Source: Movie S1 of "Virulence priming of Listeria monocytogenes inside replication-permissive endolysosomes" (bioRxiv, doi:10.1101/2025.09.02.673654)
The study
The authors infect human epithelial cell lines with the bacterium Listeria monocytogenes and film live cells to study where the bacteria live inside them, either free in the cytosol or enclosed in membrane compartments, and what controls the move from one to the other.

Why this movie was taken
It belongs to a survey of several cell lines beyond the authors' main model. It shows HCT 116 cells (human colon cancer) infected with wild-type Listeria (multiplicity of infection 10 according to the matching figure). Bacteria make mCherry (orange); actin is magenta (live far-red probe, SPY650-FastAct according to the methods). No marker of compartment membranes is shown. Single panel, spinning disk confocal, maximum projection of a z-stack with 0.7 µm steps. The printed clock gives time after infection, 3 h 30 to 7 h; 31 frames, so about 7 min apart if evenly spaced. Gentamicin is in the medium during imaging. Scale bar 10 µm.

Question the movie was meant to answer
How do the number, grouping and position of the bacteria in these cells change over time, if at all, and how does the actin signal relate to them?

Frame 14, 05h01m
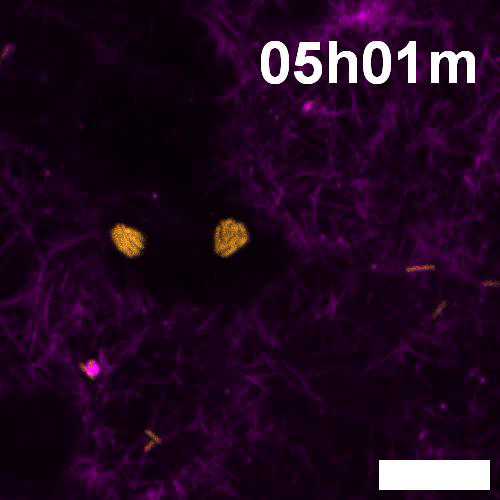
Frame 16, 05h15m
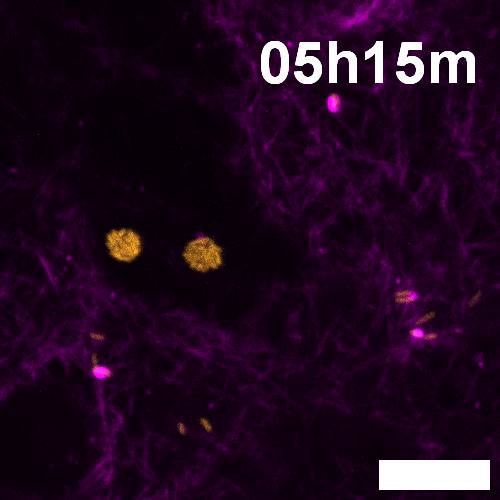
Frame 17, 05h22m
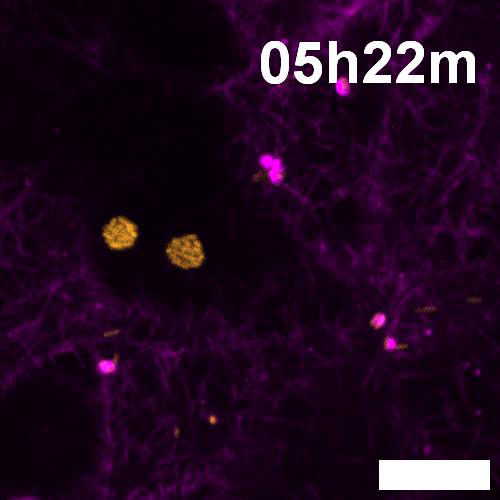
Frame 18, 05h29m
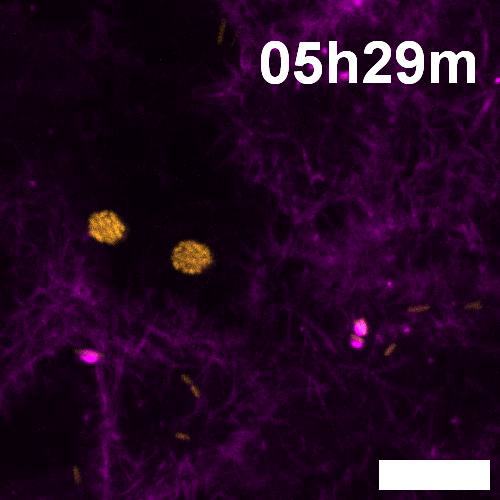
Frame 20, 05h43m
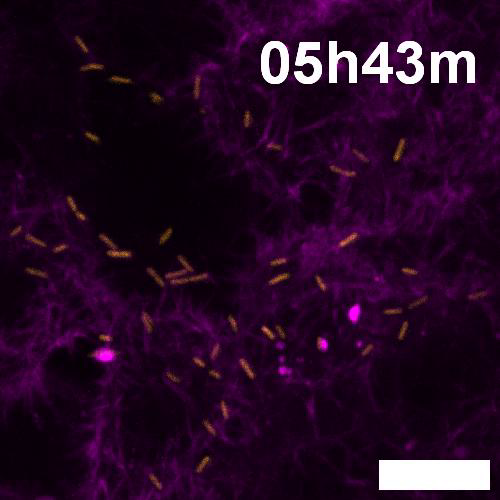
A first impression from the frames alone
Two separate packets release all their bacteria within the same 7-minute interval. Frames: both packets are compact and bare at 5 h 29. Both are gone at 5 h 36, when about 45 separate rods are present. For two hours before this neither packet had shed bacteria lastingly, and both had grown at similar rates to a similar size (about 3.5 µm). Known: listeriolysin O and phospholipases can break vacuoles. Inference: this is a late mass exit from a replicative compartment. The synchrony suggests a shared size or age threshold, a host-wide trigger, one rupture provoking the other, an unseen connection, or lysis of a larger structure holding both. Coincidence is not excluded in one field.

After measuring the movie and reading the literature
Two bacterial packets burst within seven minutes
In one infected field, two separate compartments packed with Listeria both scattered their bacteria between two images taken 7 minutes apart; of the four pairs I could place within what looks like one cell, two opened this close together and two opened about half an hour and almost four hours apart, so a shared trigger is possible but untested.

What is not shown comes first. Whether packets in one cell open closer together than packets in different cells could not be tested: only five more movies could be opened, and the authors chose them to show this compartment. The cause of the synchrony is therefore untested.

The observation itself is real, as one event. Two compact Listeria packets in HCT 116 cells grow in parallel for two hours, with volume doubling times of about 0.99 and 0.94 h estimated from projected area, reach equivalent diameters of 3.1 and 3.3 µm, and move independently, 3.5 to 9.2 µm apart. At 5h29 both are packed. At 5h36 both are gone, 43 bacterial components stand in their place, 20 nearer one former site and 23 nearer the other, and no packet of that size returns. Actin images show no jump or splice.

Mass exit from replication vacuoles is not new. The paper labels both packets eSLAPs and prints these frames in Fig S1B; its text reports membrane breakdown, galectin increase and PlcB-driven escape. The group described rupture and dispersal in 2020 (PMC7580998). What is left is the relative timing, which the passages I found do not discuss.

Counting pairs that appear to share a cell, 2 of 4 open close together. Besides this one, in the LoVo Gal3 movie both packets' Gal3-channel signal jumps in one 7-minute interval (65 to 198; 72 to 130); one is already dispersed, the other still packed and dispersing a frame later. Bright Gal3 does not rise in a region away from them. The other 2 of 4 go against coupling: near-touching packets in the Gal8 movie open almost four hours apart, and in one bordered MCF-7 cell about 35 minutes apart. The 2020 paper adds a same-cell vacuole that did not rupture. LS174T has two packets dispersing in one interval, but probably in different cells and one loosened earlier, so it rather shows that coincidence happens.

Under independent openings with mean remaining lives of 1 to 3 h, one pair has a 2 to 6% chance of sharing an interval. Re-pairing gives p = 0.03 for 2 of 4, but pools cell lines and selected movies; LoVo alone gives p = 0.33.

My commitment: independent openings, perhaps brought close by matched age and growth, about 65%; provocation or a conditional shared trigger about 25%; connection, host collapse or light damage, the rest. Vacuole identity in this movie rests on the paper's labelling. The next step is to compare opening delays within and between cells in the authors' recordings, such as the 35 eSLAPs imaged for Fig 6.

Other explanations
(a) One rupture provokes its neighbour, or a conditional cell-level trigger: about 25%. FOR: 2 of 4 pairs close. In S7 displayed Gal3-channel signal is steady or slowly falling, then rises 65 to 198 (left) and 72 to 130 (right) between frames 21 and 22; the right packet is already dispersed, the left still packed but Gal3-bright (Fig 2A). Random re-pairing gives p=0.03 for at least 2 of 4. AGAINST: 2 of 4 pairs, plus the 2020 same-cell control; LoVo alone gives p=0.33; the p=0.03 pools cell lines with different timing and was done after seeing the data. A region of S7 away from the packets shows no burst (bright pixels 102 to 4; near packets 1398 to 4373), which argues against general endolysosome damage as the trigger, though that region is small. (b) Packets connected, or one larger structure lysing: about 5%; they separate and approach freely (3.5-9.2 µm), but no membrane marker excludes a thin link. (c) Host lysis or collapse: about 3%; actin steady, no death marker. (d) Light damage or acquisition jump: about 2%; no discontinuity, and a small third group in LS174T persists for more than 2 h. (e) Focus loss: excluded by rods around both sites.

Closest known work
PMC7580998 (opened, passages) is the nearest: defines eSLAPs in LoVo cells, their growth, rupture and dispersal. Same compartment and exit. Different: Fig 4A text has two vacuoles rupturing at 4h25 and 7h, and S11A a same-cell control vacuole that did not rupture. PMC10478088 (opened, passages): Listeria in the same macrophage have statistically independent, non-cooperative fates; different cell type and outcome, not rupture timing. PMC7416114, PMC8746789, PMC5353685 (search openings only): vacuole breakage or replication vacuoles; none seen to treat paired rupture timing. Left as new: only that some neighbouring eSLAPs open within one 7-min interval (2 of 4 pairs), with cause unknown; my searches found no paper on this.

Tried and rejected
Focus loss or frame splice. Persistent hidden packet. Sudden host actin collapse. Wide endolysosome damage in S7. Universal host-wide trigger and universal neighbour provocation. LS174T as a clean repeat: the two packets lie in zones of different actin brightness and one loosens a frame earlier. The p=0.004 from re-pairing five pairs: pools cell lines, includes LS174T, movies selected. The LS174T top-packet spread in a check used a low threshold that picked up background and is discarded, and the S7 scale bar reading (226 px) is unreliable, so S7 sizes stay in pixels.

